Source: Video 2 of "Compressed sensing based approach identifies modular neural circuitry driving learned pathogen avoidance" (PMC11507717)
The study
The authors place adult C. elegans on lawns of the pathogenic bacterium Pseudomonas aeruginosa PA14, film how the animals interact with the lawn over 18 hours, and look for neurons that influence this behaviour.

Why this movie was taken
It is part of the basic description of the lawn assay, one of three clips taken at different times (2, 8 and 14 hours in). This one is probably the 8-hour clip; the file carries no descriptive caption, so that is inferred from file order and the frames. In the assay, 10 one-day-old adult hermaphrodites are put on a small bacterial colony on an agar plate, surrounded by a ring of filter paper to keep worms from escaping. Single greyscale view, no fluorescent marker. The caption does not name the bacteria or worm strain; the text implies PA14. The printed clock counts from the start of the clip, 0 to 30 min, about 6 s per frame; no scale bar is visible.

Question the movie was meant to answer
How do the worms move relative to the bacterial lawn at this stage of exposure?

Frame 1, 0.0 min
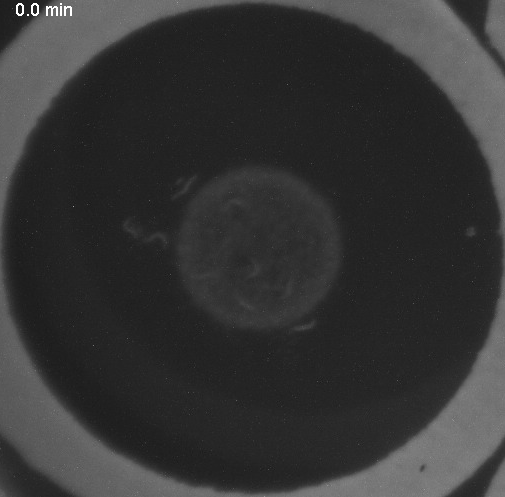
Adult C. elegans here must choose between food and danger: the bacterial lawn, presumably P. aeruginosa PA14, is edible but can infect the gut that digests it. A worm crawls by passing dorsoventral bends along its body and feeds by pumping bacteria in through the pharynx. In other work, PA14 attracts naive worms at first [PMC11094273]. Over hours, sensory neurons detecting bacterial odours and metabolites, together with signals from the infected or bloated intestine [PMC6884406], shift them toward leaving. Local oxygen also matters, because dense bacteria consume it. The clip tests where this balance stands, probably about 8 hours in, by showing whether worms stay, leave or return.

At this moment the population is split. Five worms lie within the lawn, faint against bacteria that also scatter light, and four are outside it; the tenth is not visible. The lawn's brighter rim suggests thicker growth at the edge. The outside worms have not dispersed across the bare agar: one lies close to one margin beside a small stationary fleck, two more are a short distance away with sinuous crawling postures, and one lies along the opposite edge. They are probably still sensing the lawn, but a single frame cannot tell leaving from approaching, or a lasting exit from a brief excursion.

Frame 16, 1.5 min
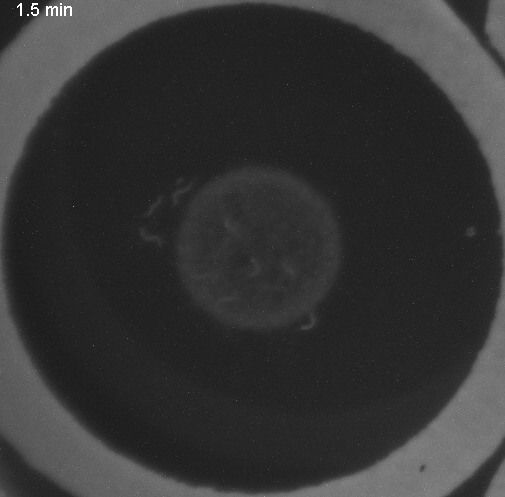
The worms are holding position at the lawn boundary rather than completing exits or returns: none fully crosses it in these 90 s. The worm on the far edge keeps one end on bare agar while the other bends inward to the lawn margin, partly straightens, then bends again. The one by the near edge curves an end toward the margin and relaxes again without entering. These ends are probably heads, which carry the main chemosensory and oxygen-sensing neurons, so repeated sampling is plausible, though head and tail cannot be told apart here.

The two worms farther out barely travel for a minute, then rearrange quickly, and one ends up beside the worm at the near edge. A healthy adult crawling on bare agar typically covers a body length in several seconds, so they are unusually local. Short reversals and turns could explain this, as could infection-related sluggishness; the late burst argues against paralysis. Within the lawn, worms bend and shift only modestly, by less than about a body length, consistent with slow movement on food.

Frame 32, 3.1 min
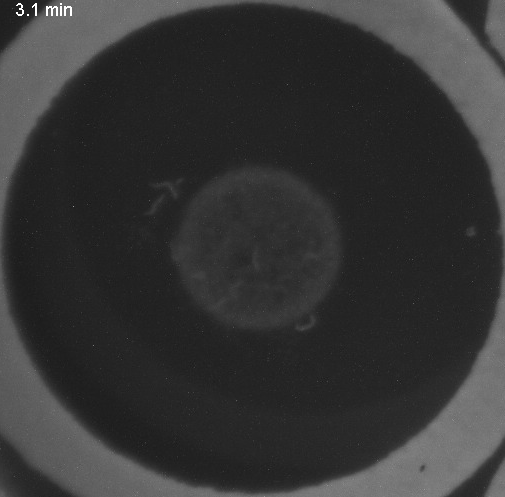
One outside worm now returns to the lawn, the first boundary contact in this clip that leads to a stay. Over about 45 s it advances roughly a body length, touches the margin with its leading end and comes to lie along it, about half its body within the rim. It then stays there as a small bulge for the rest of the interval. In other work, dopaminergic neurons that sense the texture of bacteria slow worms on entering food [PMC4872038], which could explain the stop. The rim could also hold it through its oxygen level, or the worm may simply be sluggish. Either way, being outside did not mean lasting avoidance for this animal.

The neighbouring outside worms do not follow. The one nearer the lawn slides alongside the other, then bends outward across its end, so contact may have prompted the turn. The worm on the opposite margin keeps flexing in place. Inside, one worm crawls about two body lengths from the upper part past the centre toward the lower margin, another coils briefly at about 2.2 min and then crawls off in a new direction, and a third stays near the centre, so feeding animals mix travel and turning with local dwelling. No exit is visible.

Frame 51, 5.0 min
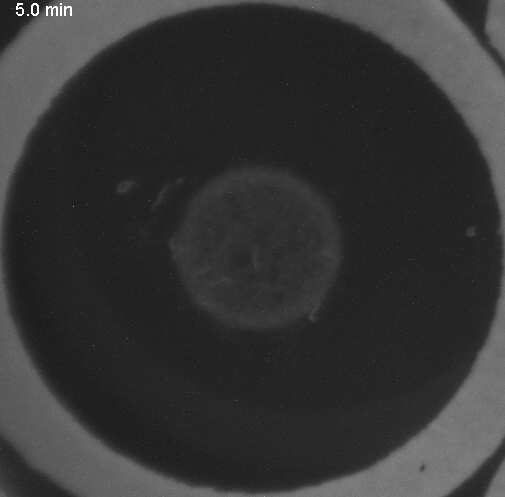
The outside worms now diverge: one edges back into the lawn while another moves away, so the pull of food and the drive to leave still compete differently in each animal. The worm on the lower margin bends one end into the rim, uncurls, and by 5.0 min has about half its body in, leaving a hooked end on bare agar. This unfinished return suggests that its flexing was edge probing rather than immobility.

The worm farther out backs or crawls away from its neighbour, reorients between 4.0 and 4.4 min, travels about a body length farther from the lawn, then coils tightly. The coil resembles an omega turn, the deep bend that reverses heading, so it may return. Its neighbour only flexes in place.

The earlier returner stays at the rim, still favouring edge residence, while the central worm curls and straightens without leaving its spot. Nearby, a worm inside the lawn moves to the lower rim and at 4.2 min pokes a tip onto bare agar, withdrawing within seconds. In other work, such head pokes are a common outcome of meeting a lawn edge and usually do not lead to leaving [PMC10752585].

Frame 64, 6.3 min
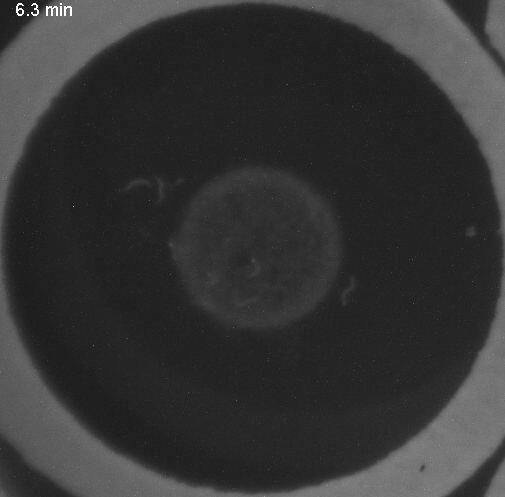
The worm on the lower margin abandons its entry, so the last note's "unfinished return" proves to be a brief probe. The end left on bare agar leads the way out, and the body is clear of the rim by about 5.5 min. If the head led the entry, this is a backward withdrawal, a reversal that chemosensory, oxygen or touch input at the rim could have triggered. The worm then follows the margin for about a body length, touches the rim again with one end at 5.8 min and draws back at once. It stays within a body length of the margin, so it rejects entry without fleeing, probably still sensing bacterial cues.

The coiled worm opens by 5.2 min and moves back lawnward until it reaches its neighbour around 5.9 min, which fits the proposed reorienting turn. It then wavers there while the neighbour bends in place; contact may be delaying both.

Inside, the central worm curls on the spot, while worms in the lower part shift position and one faint body moves parallel to the far rim, about half a body length inside it. The earlier returner remains at the edge.

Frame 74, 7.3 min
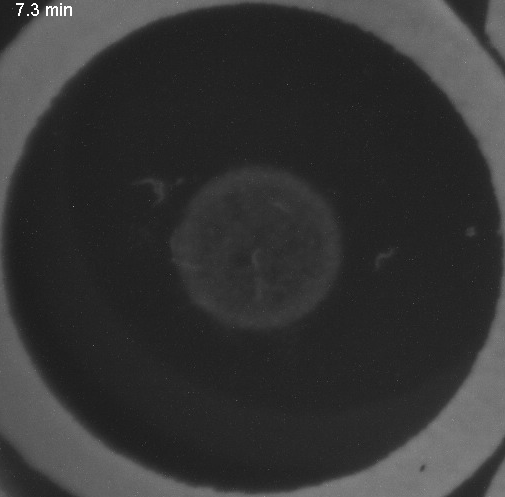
The worm that abandoned its entry now shifts from probing the lawn to leaving its edge. It bends one end back to the rim at 6.5 min, pulls away by 6.6 min, then straightens, turns outward and crawls more than a body length from the margin by 7.3 min. The second brief contact followed by withdrawal suggests repeated rejection, though contact with the rim alone cannot show whether odour, oxygen or texture triggered it. The move is quick enough to argue against severe infection-related weakness, and it may still be a local excursion.

Inside, the worms are roaming more than before. The faint body on the far rim moves inward, supporting the earlier tentative sighting. One lower worm turns toward the central worm until they lie nearly end to end, while another travels to the rim near the earlier returner, whose protruding tip fades as if drawn in. None clearly exits. The outside pair stays in contact, the farther worm sliding only slightly toward its neighbour.

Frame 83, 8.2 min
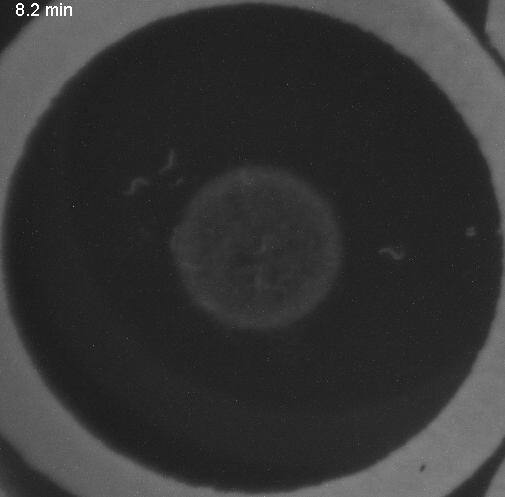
The worm that left the lawn edge now turns back, so its departure looks more like local search than committed avoidance. It crawls outward until about 7.6 min, when its mid-body lies about two body lengths from the margin. It then backs up by about a third of a body length, folds and coils tightly by 8.0 min. By 8.2 min it has reopened and lies slightly nearer the lawn. A reversal followed by a coil is the usual form of an omega-turn reorientation; falling bacterial odour could have triggered it, though such turns also occur spontaneously.

The outside pair finally separates. The nearer worm slides slowly across its neighbour's end for about 40 s, then pulls free by 8.2 min and lies farther along the lawn's perimeter without entering, while the other shifts slightly outward. Their prolonged contact was therefore not entanglement, and neither is paralysed.

Inside, the roaming worm travels to the upper rim and stops there, while the central worm curls and moves off from the lower one. No worm crosses the boundary.

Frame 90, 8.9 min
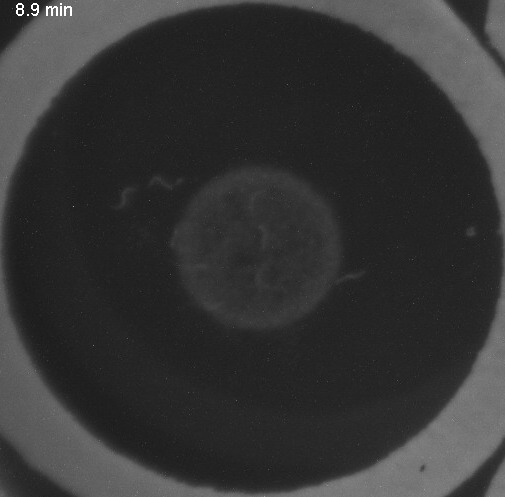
The wandering worm now completes its reorientation and returns to the lawn's edge, confirming that its departure was a local search. It coils again by 8.4 min, reopens, then straightens and runs lawnward at a little over half a body length per 6 s. Two successive coils fit a burst of sharp turns followed by a run up the rising bacterial cue, though which cue it follows cannot be seen. On touching the rim at 8.8 min it nearly halts, with most of its body still on bare agar. Contact-triggered slowing on food is a plausible cause, but this worm has already abandoned one entry and pulled back from two brief touches, so arrival is not yet re-entry.

The separation of the outside pair proves brief: the nearer worm doubles back beside its neighbour by about 8.4 min, after which the neighbour shifts outward by about half a body length. Contact may have prompted that move.

Inside, the worm at the upper rim turns inward, and the central and lower worms bend in place. No clear exit occurs.

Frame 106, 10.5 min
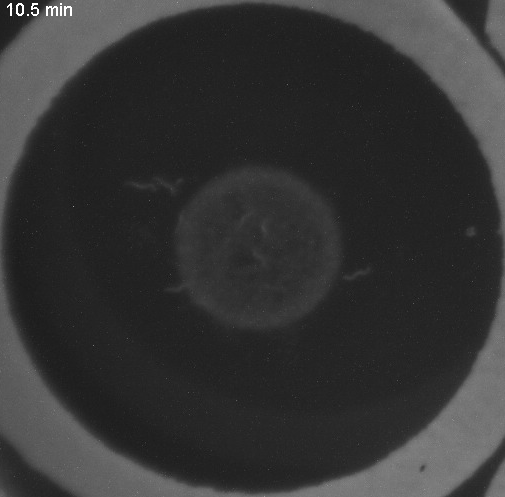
Exit pressure now appears from inside the lawn: a worm pushes out through the rim, the first outward crossing clearly under way in this clip. Its tip first shows at 9.6 min, draws back, and breaches the margin again by 9.8; by 10.5 min about two thirds of its body lies on bare agar. That takes more than 40 s, far slower than the earlier run toward the lawn, so this looks like hesitant edge crossing rather than escape. It is probably the worm last seen nearby at the rim, and it may yet withdraw. Pathogen cues, gut infection or a rise in oxygen could drive it, as could ordinary edge exploration.

The worm that ran back to the opposite margin does not re-enter; it keeps only its tip at the rim for about a minute and a half, then slips slightly off, another contact without staying. The earlier returner shifts along the edge by about half a body length near 9.5 min, then lies still and mostly within the rim, a settled edge resident. In the outside pair, the farther worm uncurls and rejoins its neighbour, whose end bends lawnward. Inside, the central and lower worms stretch nearly end to end, then curl apart.

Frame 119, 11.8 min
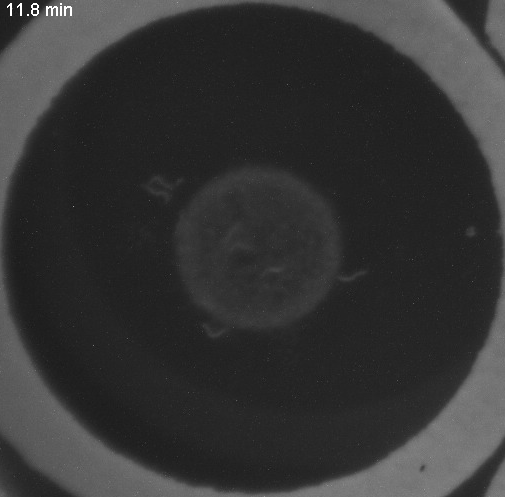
The exiting worm hesitates, then completes the crossing, but it stays beside the food: the first full exit here becomes edge-following. By 10.9 min it has drawn part of its body back toward the rim. By 11.2 min it has bent sharply along the margin, and by 11.4 min nearly all of it lies on bare agar. It then follows the perimeter, about two body lengths from its exit point, and by 11.8 min a U-shaped bend points one end back at the rim. Probably the same gradients that make the edge acceptable keep turning it back, so leaving the lawn is again not fleeing it. Low-oxygen avoidance or mild pathogen aversion would both fit.

Inside, one worm travels about one and a half body lengths toward the lower half, while the other two converge slowly. On the opposite side, the repeated visitor shifts in and touches the rim again, still outside. The farther member of the outside pair folds against its neighbour, prolonging their local contact.

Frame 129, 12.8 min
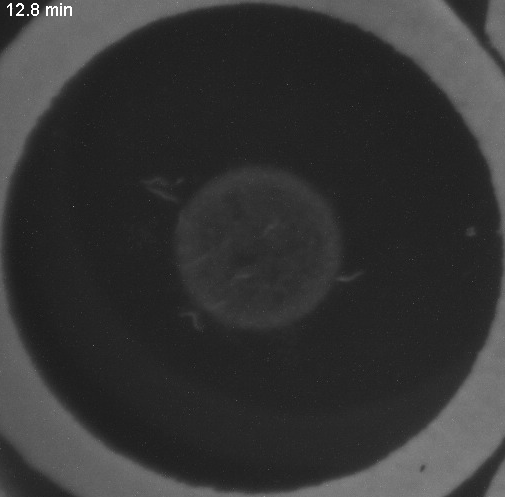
The worm that left the lawn keeps searching its edge instead of escaping or re-entering. It stretches slightly outward at 12.0 min, coils tightly at 12.1, then reopens by 12.3 and follows the perimeter for about a body length. It brings one end close to the rim around 12.5 min and bends outward again. The coil again resembles an omega turn, so turns triggered by weakening food cues may be keeping it near the lawn, although spontaneous turning could do the same.

Inside, the two converging worms overlap at about 12.0 min, then separate, so crowding is transient and feeding animals can still roam. One curls past the lower worm, straightens and travels about a body length away, while the lower worm bends in place. The other crawls steadily toward the rim, about a body length in half a minute, showing as a faint straight streak.

In the outside pair, one worm straightens by 12.8 min with an end close to the margin. The repeated visitor opposite keeps only its inner tip at the rim. No crossing is completed.

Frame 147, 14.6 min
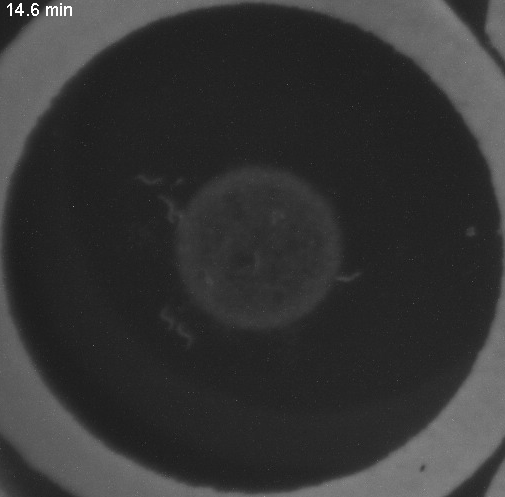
A second worm now leaves the lawn, so exit pressure inside is not confined to one animal. The worm that had been crawling outward as a faint streak reaches the rim by 13.3 min and curls there as a small bulge at 13.4. By 13.7 min a curved body arches out beside the earlier leaver, and by 14.3 min two separate curled worms lie on bare agar. This crossing takes under a minute and looks less hesitant than the first; steady travel just before it fits other work in which worms leave lawns mostly from the roaming state [PMC10752585]. Shared odour, oxygen or infection cues could drive both exits, but two events do not establish a trend. The worms tangle briefly around 14.0 min, then uncurl nearly end to end and move about a body length from the margin, where touch may have helped turn them outward.

In the outside pair, the nearer worm breaks away after 14.3 min and reaches the rim, so the lawn still attracts some animals. The repeated visitor opposite barely moves. Inside, the central worm curls tightly and reopens, while the other two visible worms bend locally.

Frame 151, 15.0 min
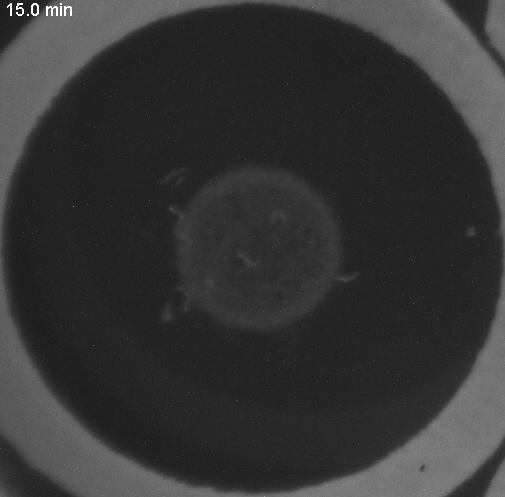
The balance tips back toward the lawn: worms on two sides of it crawl in within about 25 s, so the recent exits look like short excursions. One of the two leavers turns lawnward by 14.7 min, touches the rim at 14.8 and is about half merged with it at 14.9. A hooked part of its body then projects out again at 15.0, probably a reversal or sharp bend at the edge, so its re-entry is not secure. Its speed argues against severe weakness. Its companion folds from a V into a compact coil, resembling an omega turn, and stays on bare agar.

The nearer worm of the outside pair loops against the rim and draws in part of its body, leaving an end outside. It does so exactly where the earlier returner has been lying, so the bulges along this stretch are the two bodies, now touching; contact or a shared favourable stretch of rim could explain the pairing. Its former neighbour now also moves lawnward, past the stationary fleck, consistent with sensing food cues. The central worm turns locally; the repeated visitor opposite stays put.

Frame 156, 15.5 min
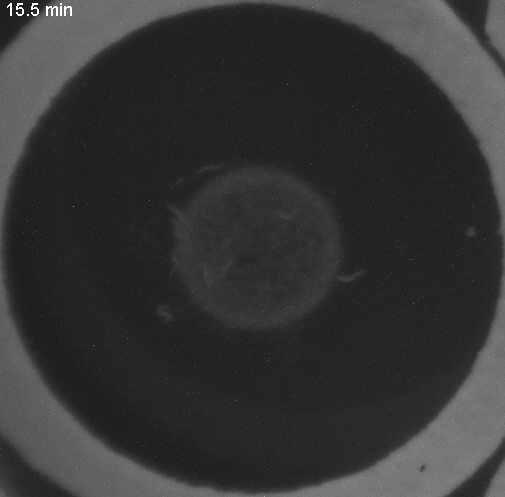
The lawn edge keeps holding worms, and the insecure re-entry of the last note now becomes edge residence. The leaver whose hooked body projected from the rim bends into a U against the margin at 15.1 min, lies along it by 15.2, then slides along and into the rim until only a faint trace remains at 15.5. Food texture or the rim's oxygen level could hold it there. Its companion stays on bare agar, opening from its coil at 15.3 and curling again by 15.5. Repeated tight bends without net travel suggest unresolved reorientation rather than a run.

The former neighbour of the outside pair leaves the fleck behind and crawls more than a body length along the perimeter, reaching close to the rim without entering, so it may be following a food-cue gradient. The worm it left still straddles the margin, with slightly more body exposed. Inside, the central worm straightens, turns and travels about a body length to the lower worm, again mixing dwelling with brief roaming. The opposite visitor barely moves.

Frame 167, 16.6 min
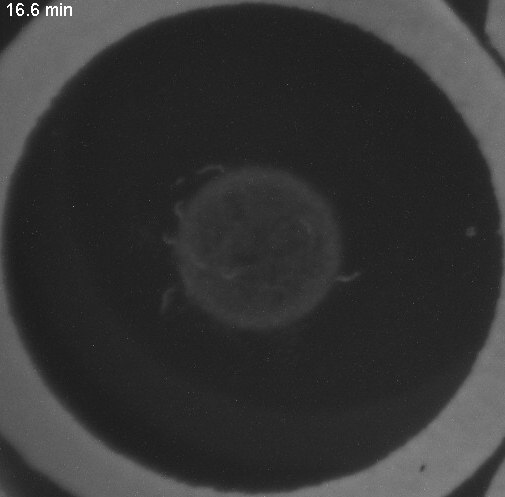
Edge residence continues, but it leaks outward: late in the interval a worm held in the rim pushes a short bent end onto bare agar. The leaver that slid into the rim first travels along it until it meets the resident below the straddling worm, at 15.8 to 15.9 min. One of the two then crawls back along the inside of the rim, its tip just showing at the margin around 16.1. The other extends an end from 16.3 and has hooked it outside by 16.6, so far a probe rather than an exit. The bodies overlap too closely to say which is which. Touch, oxygen, pathogen odour or spontaneous turning could each prompt the probe.

The companion leaver opens from its coil by 15.7 min, holds a shallow hook, then ends with one end slightly nearer the margin. Its tight turning has thus given way to slow reorientation, not a run. The straddling worm retracts and hooks its exposed end, and the opposite visitor edges slightly inward.

Inside, the paired worms separate after 16.0 min, one bending toward the centre while the other shifts along just inside the rim. A third travels slowly along the far side, consistent with slow movement on food. No worm completes a crossing.

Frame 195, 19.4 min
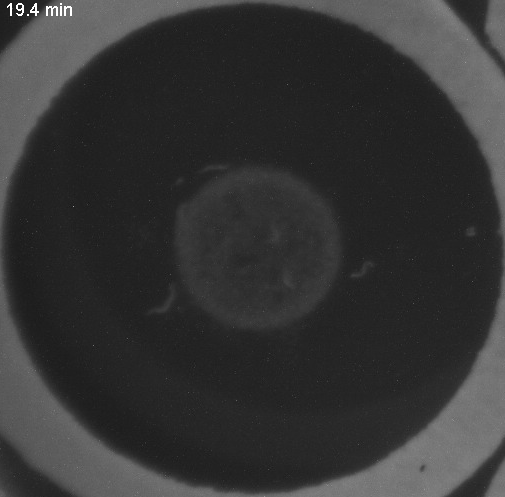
The lawn edge is collecting worms in some places and releasing them in others, so the exchange stays local. The straddling worm keeps its hook outside until about 17.5 min, then lies along the rim by 18.0, end to end with at least one other edge resident. The short probing end below it also withdraws by 17.1, so that was not an exit. A worm from just inside the lawn joins this cluster by 17.8, so the rim gains animals as the interior loses them.

Near the companion leaver, another body emerges along the rim by 17.2 min and lies against it from then on. At 19.4 they form one outline stretched outward, but it is too large for a single worm, so both are probably still on bare agar, partly overlapping. Touch or a shared cue could keep them together.

The opposite visitor, nearly still until 18.9, is clear of the rim by 19.4 and bent into an S. Its abrupt departure after a long pause fits a behavioural switch better than paralysis; the trigger is unseen.

Inside, two worms meet near the centre around 18.5 min, then separate, so crowding again looks transient. They are the only two now visible well inside the rim. The worm along the upper perimeter barely moves.

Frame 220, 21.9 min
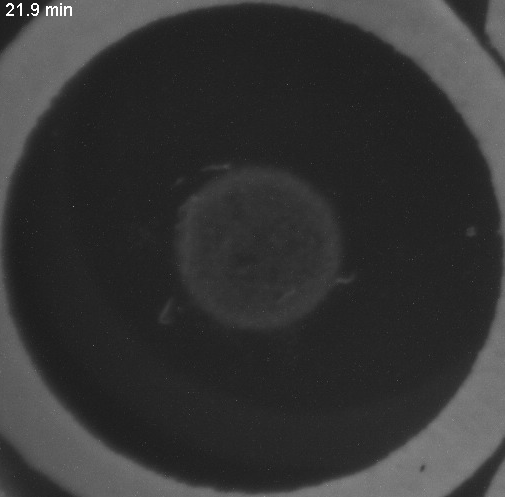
The bare agar again fails to hold a worm that leaves. The opposite visitor, whose departure looked like a behavioural switch, moves about a body length farther out, bends sharply by 20.2 min, is straightened and heading lawnward at 20.6, and reaches the rim by 20.8 in a run of over half a body length per 6 s. It then stalls with most of its body outside, flexing its outer end. Falling bacterial cues could have prompted the turn, and contact with bacteria or the oxygen level at the rim could explain the halt; it has now touched this margin repeatedly without settling inside.

Inside, the central worm travels to the upper part of the lawn and then along it for several body lengths, reaching the rim by about 21.5 min, where it joins the edge residents and a bulge later appears. This is roaming on food, not exit, but it leaves only the lower worm well inside. That worm shifts locally.

The two worms beside the companion leaver's position stay out together, lying over each other and, at 20.6, end to end. At 21.7 min one of them crosses the rim and moves along just inside it, while the other is left alone and folded. That return came about four minutes after the second worm had emerged. The upper-perimeter worm stays almost still.

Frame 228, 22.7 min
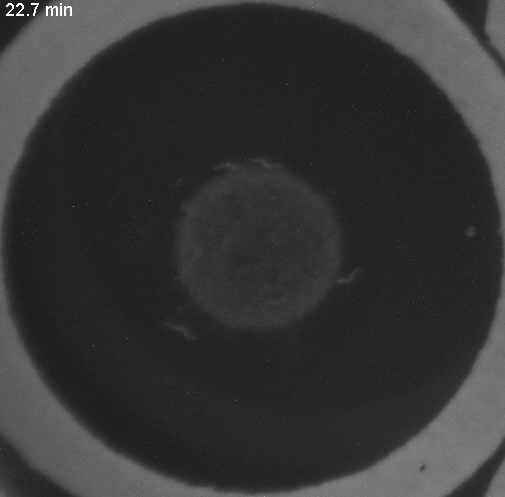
A worm in the lawn's rim now makes a fast exit, then follows the edge. The bulge left where the roaming worm had faded curls within the lawn at 22.2 min. A body then slips along the margin at 22.3, meets the long-still upper-perimeter worm at 22.4, and by 22.6 one worm lies just ahead on bare agar. If the emerging worm slid past, it covered nearly two body lengths in under 20 s, too vigorous for severe infection-related weakness; alternatively, touch drove the resident forward. Either way, the worm left behind shifts along the perimeter, so its long stillness was not paralysis. Both hug the margin, as if the same gradients hold them there.

Just below, another end projects at 22.3, hooks, and is nearly withdrawn by 22.7, another probe. The companion leaver unfolds, straightens and moves slightly along the perimeter. The opposite visitor slips off the rim again, still not entering, while the lower worm inside bends and drifts slowly, consistent with dwelling.

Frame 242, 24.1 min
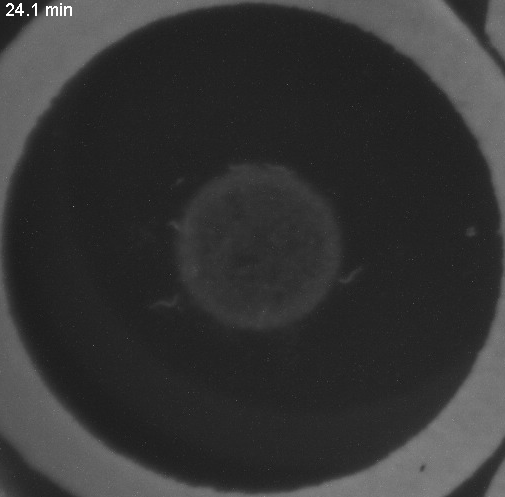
The fast exit dissolves back into edge residence, so leaving again fails to become escape. The two worms on the upper perimeter sink toward the rim by 23.2 min; one arches briefly outward at 23.6, then both lie flattened along the margin, largely merged with it, by 24.1. Settling within 90 s of a vigorous exit points to retention by food texture, odour or local oxygen rather than exhaustion, though which cue acts is unseen.

Nearby, the probing worm pushes an end out by 22.9 min, pulls it partly back at 23.4, reaches out farther at 23.6, then retracts to a short stub. Such repeated out-and-back probing suggests opposing drives at the boundary. Another resident lies just inside the rim below it.

The companion leaver shows a more decisive switch: it curls at 23.4, holds a U, and by 24.1 has opened with one end pointing to the rim, probably a slow reorienting turn.

The opposite visitor only flexes beside the margin. Inside, the lower worm turns after 23.4 min and by 24.1 reaches almost to the lower margin. No worm is now clearly visible in the central lawn, so the animals still in food are at its edge.

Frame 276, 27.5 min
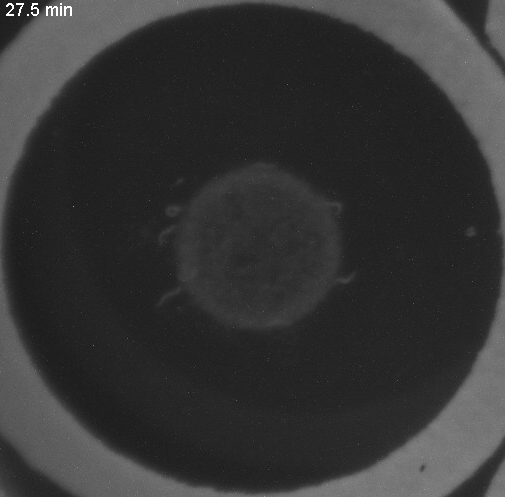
Exit pressure rises at one stretch of rim: the probing worm finally commits, and a second worm follows from almost the same place. The prober extends outward from 24.7 to 25.8 min and is clear of the lawn by 26.3, while another body remains just inside where it emerged. That body projects from 26.5, meets the leaver by 26.9, and by 27.5 two worms lie outside, one tightly coiled and one curved. Local bacterial or oxygen conditions, or contact between the worms, could link the exits, but coincidence is possible. Both stay within about a body length of the rim.

One upper-perimeter worm slides along the margin between 24.7 and 25.2, then repeatedly straightens and hooks its exposed part while the rest stays at the rim. This fits edge sampling. Its neighbour shrinks to a slight bulge.

The companion leaver approaches until one end reaches the rim, where a resident's end stretches out toward it, and the opposite visitor shifts in to touch the rim again. The last worm inside lies along the lower margin by 27.2. Leaving and approach therefore still coexist, with no dispersal across the agar, but the middle of the lawn is empty.

